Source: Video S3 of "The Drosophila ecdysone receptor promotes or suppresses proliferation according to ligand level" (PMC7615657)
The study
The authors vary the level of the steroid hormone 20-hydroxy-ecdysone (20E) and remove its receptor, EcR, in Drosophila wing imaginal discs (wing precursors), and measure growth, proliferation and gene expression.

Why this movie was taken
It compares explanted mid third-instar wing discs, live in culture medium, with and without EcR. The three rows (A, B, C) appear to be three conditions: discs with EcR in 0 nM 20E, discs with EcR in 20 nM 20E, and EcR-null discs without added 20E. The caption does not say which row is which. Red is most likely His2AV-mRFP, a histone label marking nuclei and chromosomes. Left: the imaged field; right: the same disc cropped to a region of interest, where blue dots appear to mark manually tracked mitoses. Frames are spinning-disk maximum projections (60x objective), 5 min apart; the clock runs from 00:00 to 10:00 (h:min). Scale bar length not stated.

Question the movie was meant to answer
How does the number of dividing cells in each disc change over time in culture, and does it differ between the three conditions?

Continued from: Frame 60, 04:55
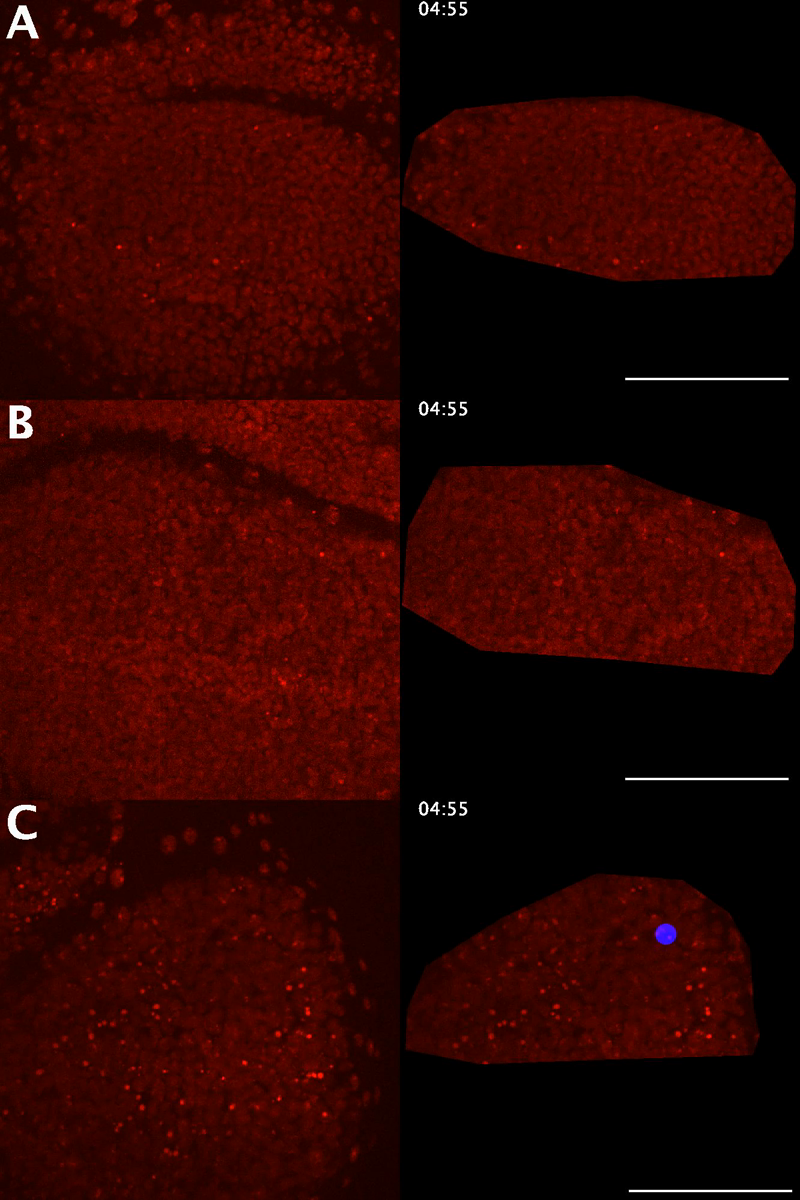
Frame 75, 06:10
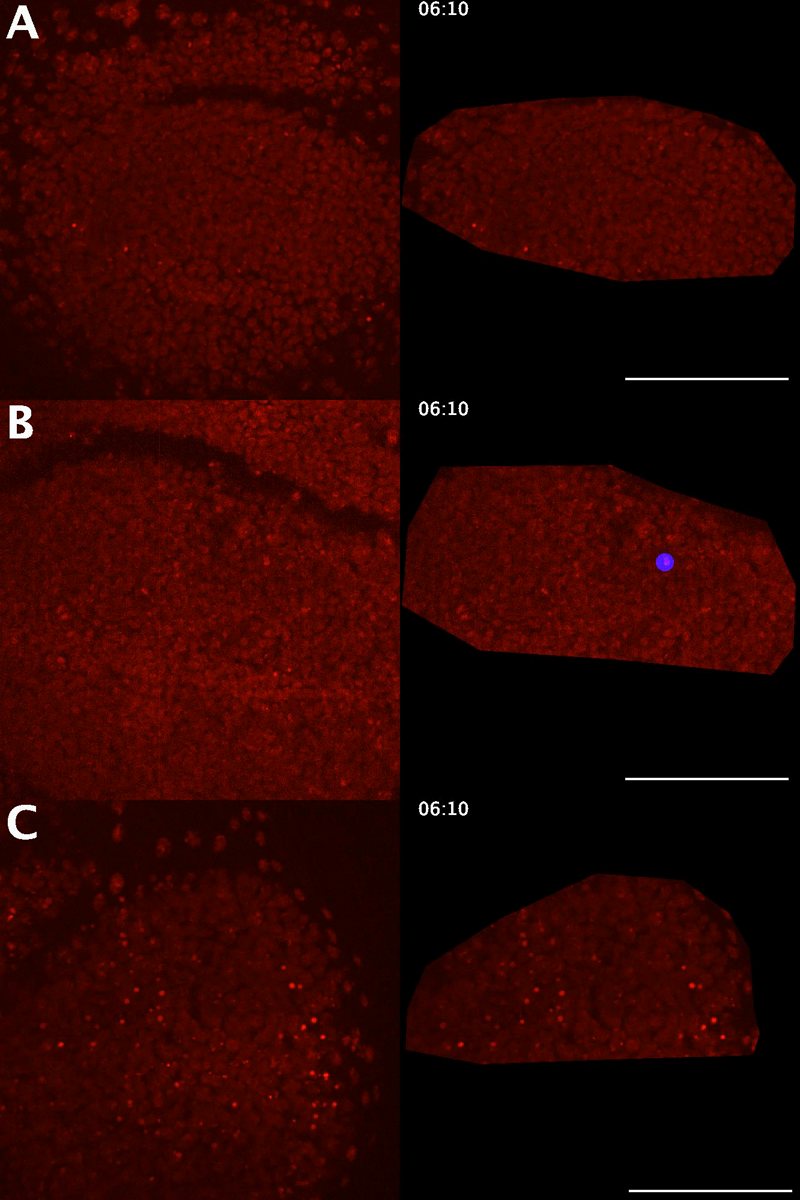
Cells in B have resumed entering mitosis and C's continue at a low rate, while A's remain stopped. From 05:00 to 06:10 the marks total none in A, 13 in B and seven in C. Four of B's plates appear together at 06:00, two of them near neighbours, and none is marked at 06:05, so these cells are still completing mitosis promptly.

B was therefore in a lull, whereas A has had no mark since 03:25. A shared culture stress may slow all three, but it does not easily explain A's silence alone.

This now leans toward derepression: A would be the hormone-starved disc, its unliganded EcR probably repressing genes needed for division, with B and C being the 20E-treated and null discs in some order. C's specks, though somewhat fewer than at their peak, might favour C as the null if they are dying cells, but this is a guess. The centre of A's pouch stays packed, so its cells look held in interphase. At its margin, however, nuclei are beginning to space out, which is not seen in B and could mean the disc is also in poorer condition.

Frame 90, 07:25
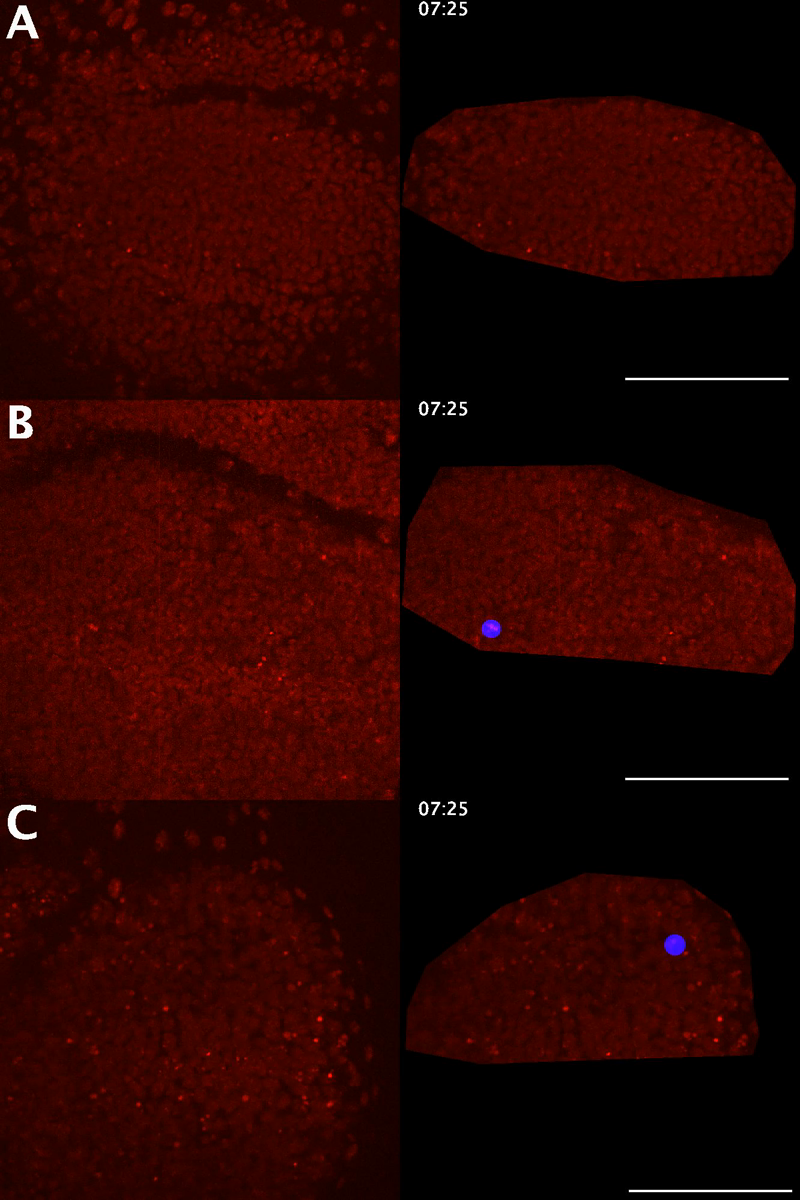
Cells in B and C are sustaining division more than seven hours into culture, while A's stay out of mitosis. From 06:15 to 07:25 the marks total none in A, 15 in B and ten in C. B's plates are scattered across the pouch, with two close together at 07:10; three of C's appear as neighbours at 07:00. C's scored area is smaller, so its rate per area now roughly matches B's.

String is short-lived, so cells dividing this late probably made it in culture rather than using stock from the larva. A has now gone 48 time points, four hours, without a mark, though the centre of its pouch keeps packed interphase nuclei. This strengthens derepression: unliganded EcR would block mitotic entry in A, and hormone or EcR loss would lift that block in B and C.

The nuclei around A's pouch margin continue to separate, so declining health of that one disc remains an alternative. C's specks are now clearly fewer than at their peak, as if dying nuclei were being cleared faster than new ones form, and B shows a few similar ones, which weakens my guess that they identify the null.

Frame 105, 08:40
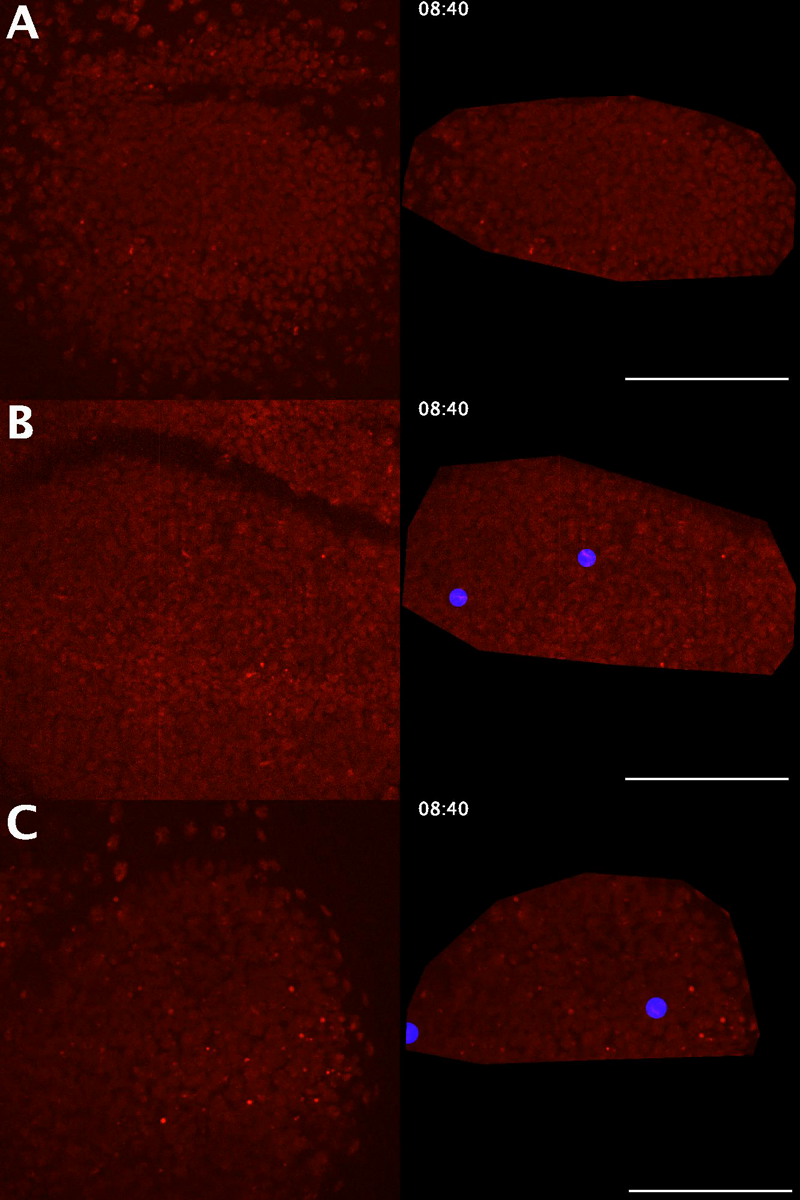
Cells in B and C are now dividing at a low, steady rate, while A's remain out of mitosis. From 07:30 to 08:40 the marks total none in A, 12 in B and eight in C. B stays near its previous level of 15, so its recovery looks like a plateau, at about a third of its early rate. C is a little below its own modest early rate.

A once gave about one mark per time point and now has none in 63, so chance cannot explain its silence. The centre of its pouch stays packed, without widespread condensed fragments, which fits a lasting interphase hold, probably imposed by unliganded EcR. But the closely packed area has kept shrinking as nuclei at the margin and beyond the fold come apart, which does not happen in B or C, so A's tissue is changing as well as its cell cycle, and one unhealthy disc could look similar.

C's near-constant rate would suit a null disc, whose cells cannot sense hormone loss; B's partial recovery would suit supplied 20E. This remains a guess. C's specks continue to decline, so death is not visibly spreading.

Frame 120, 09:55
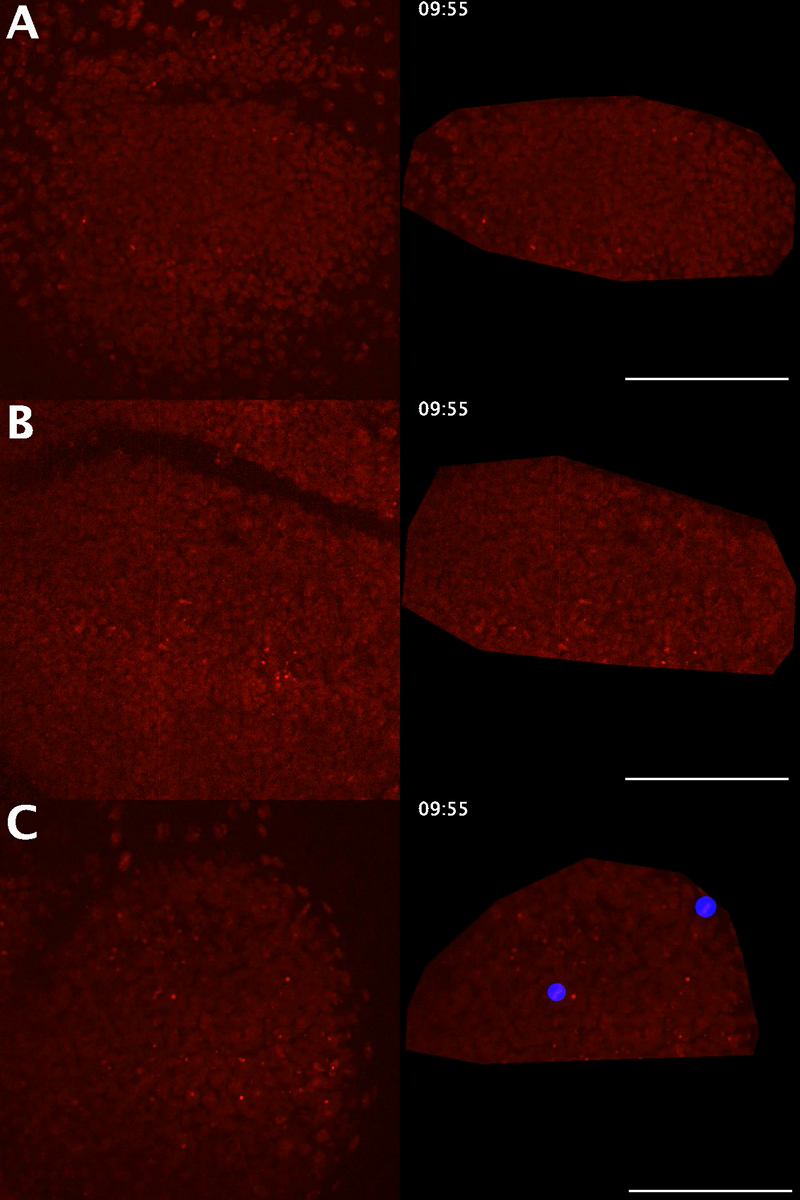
Cells in C are now dividing at least as often as those in B near the end of ten hours, and those in A stay out of mitosis. From 08:45 to 09:55 the marks total none in A, 11 in B and 14 in C. B holds its plateau, with three plates together at 08:55 and again at 09:20, while C rises toward its early rate, with three at 09:00. A bar seen in B's scored area at 09:50 and 09:55 is never marked, so an occasional plate is missed.

Since 05:10 the marks total none in A, 49 in B and 39 in C, although C's scored area is smaller. This pattern supports derepression: unliganded EcR probably blocks mitotic entry in A, and hormone or EcR loss relieves it in B and C, though with one disc per row this cannot be certain. A's tissue also keeps loosening around the packed centre of its pouch, so poor condition may contribute.

Bright bodies now cluster in B's pouch far from the fold, mostly at or outside the edge of the scored area, and probably mark dying cells. Specks therefore do not identify the null, and which of B and C it is remains open.

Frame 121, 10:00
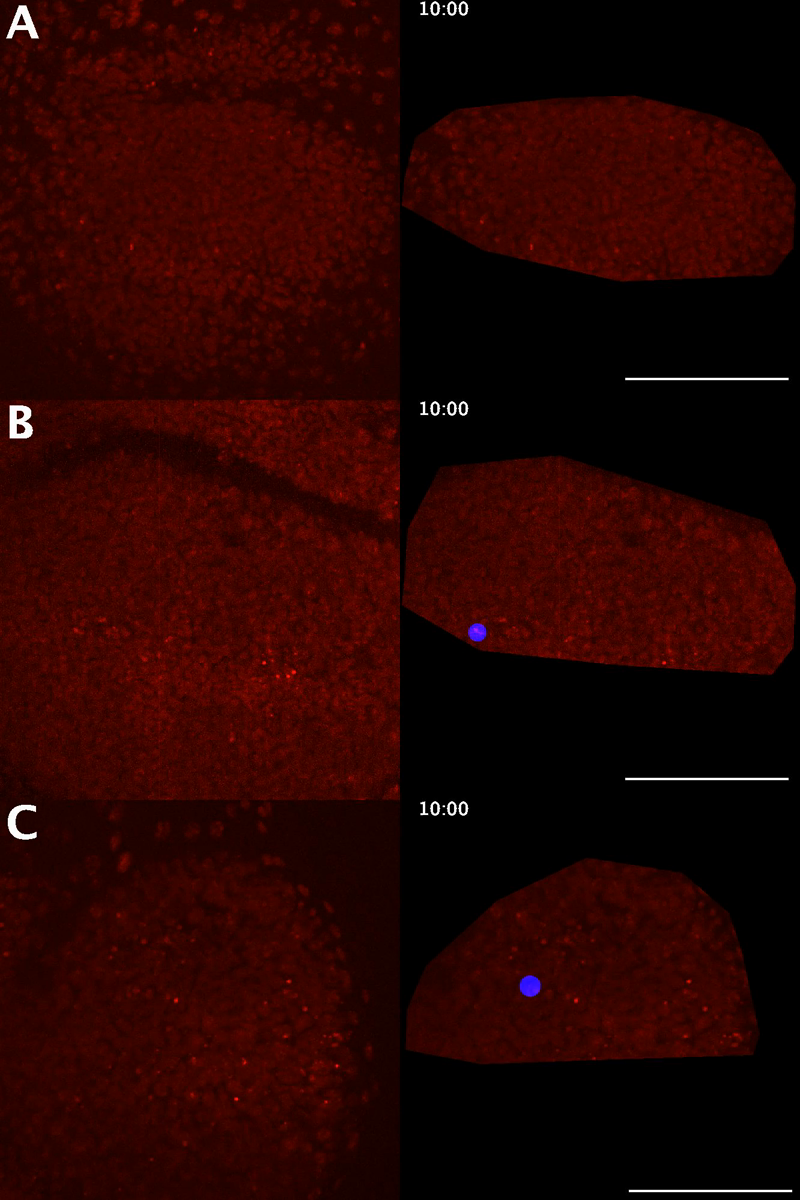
Cells in B and C are still entering mitosis at ten hours, while A's remain out of it: one mark each in B and C, none in A. C's plate near the pouch margin is gone. Its other earlier plate is replaced by two small bodies either side of where it lay, as expected of separated sisters, so the remaining mark, farther from a persistent speck, is probably a different cell.

A has now gone 79 time points, more than six and a half hours since 03:25, without a mark. The centre of its pouch still has packed nuclei, so those cells look held rather than lost, but nuclei around the margin and beyond the fold have drifted apart, and the closely packed area is about 30% smaller than at 03:40. B and C total 50 and 40 marks since 05:10.

My derepression argument was partly circular, because I identified A as the hormone-starved disc from its silence. The study's companion dose series helps: its disc labelled 0 nM also falls silent, with its last mark at 04:10, while its 20 nM disc keeps dividing. If A is that condition, unliganded EcR probably blocks division, and 20E or EcR loss relieves it. If A were instead the null, EcR itself would be needed, even without hormone. Row identities and replicate discs would decide.

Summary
Wing pouch cells divide asynchronously within a pseudostratified epithelium, and histone-labelled chromosomes condense into brief plates. EcR, paired with Ultraspiracle, is known to repress targets without 20E and to release or activate them when hormone binds (PMC5382322). Here, cells in all three pouches entered mitosis at first, most often in B (seven marks at 00:00, and clusters at 01:25). Many plates were gone within five minutes, so cells were completing mitosis promptly. By 02:30–03:40 divisions had fallen in all three discs, probably as cells already committed to mitosis finished and fewer followed. B and C then continued at a low rate with lulls, B recovering from about 05:00, and both still had a dividing cell at 10:00. A's last mark was at 03:25. The centre of its pouch kept packed nuclei, which suggests a hold in interphase rather than wholesale loss, but from about 05:00 nuclei at its margin and beyond the fold came apart, which did not happen in B or C. If A is the hormone-starved disc, unliganded EcR probably imposes the hold, and 20E or EcR loss relieves it; poorer tissue condition in A may be a consequence or a separate cause.

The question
Largely. Division falls in all three discs but stops only in A. Over ten hours the marks total 32 in A, 160 in B and 75 in C. By hour, A gives 13, 12, 6 and 1, then none. B gives 38, 33, 24 and 10, drops to 3 in the fifth hour, then recovers to 8–13. C gives 9 and 15, drops to 3–4 per hour in hours three to five, then holds 6–7 and reaches 12 in the last hour. From 05:10 to 10:00 the totals are none in A, 50 in B and 40 in C. The contrast shows at 00:00, 01:05, 03:40, 07:25 and 10:00. Row identities are not given, there is one disc per row, the scored areas differ, C lacks one time point, and a few plates are missed or marked twice. In the study's labelled dose series the 0 nM disc likewise has its last mark at 04:10 while the 20 nM disc keeps dividing, which supports reading A as 0 nM. Which of B and C is the null is not shown.

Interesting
1. Divisions in B and C dip at about 02:30–05:00 and then recover without A. The dip could be explant or imaging stress, or exhaustion of pre-committed cells before culture-driven division begins; wing discs in standard media are known to lose mitoses within hours (PMC4159298). I am fairly sure of the dip and unsure of the cause. Varying light dose and time before imaging, with FUCCI and a String reporter, would test it.

2. A's closely packed area shrinks by about 30% from 03:40 to 10:00 after its divisions stop. Hormone-starved cells may change shape or adhesion, the tissue may curve out of view, or the disc may be failing. I am sure of the loosening, not of its cause. A junction marker, a viability dye and adding 20E back late would separate these.

3. Round, condensed bodies roughly double in C between 02:25 and 03:40 while its cells still divide, then decline to well under half; similar ones cluster in B late. Death and proliferation may coexist, with clearance. They are probably dying nuclei, but histone alone cannot prove it. A live caspase reporter or Dcp-1 staining, with p35 expression, would test it.

4. B's early mitoses come in bursts: seven plates packed together at 01:25, yet four of the first 16 time points empty where chance predicts about one. Neighbours may share recent ancestry or a local signal, though focus changes could mimic gaps. Lineage tracking and spatial statistics across replicate discs would decide.

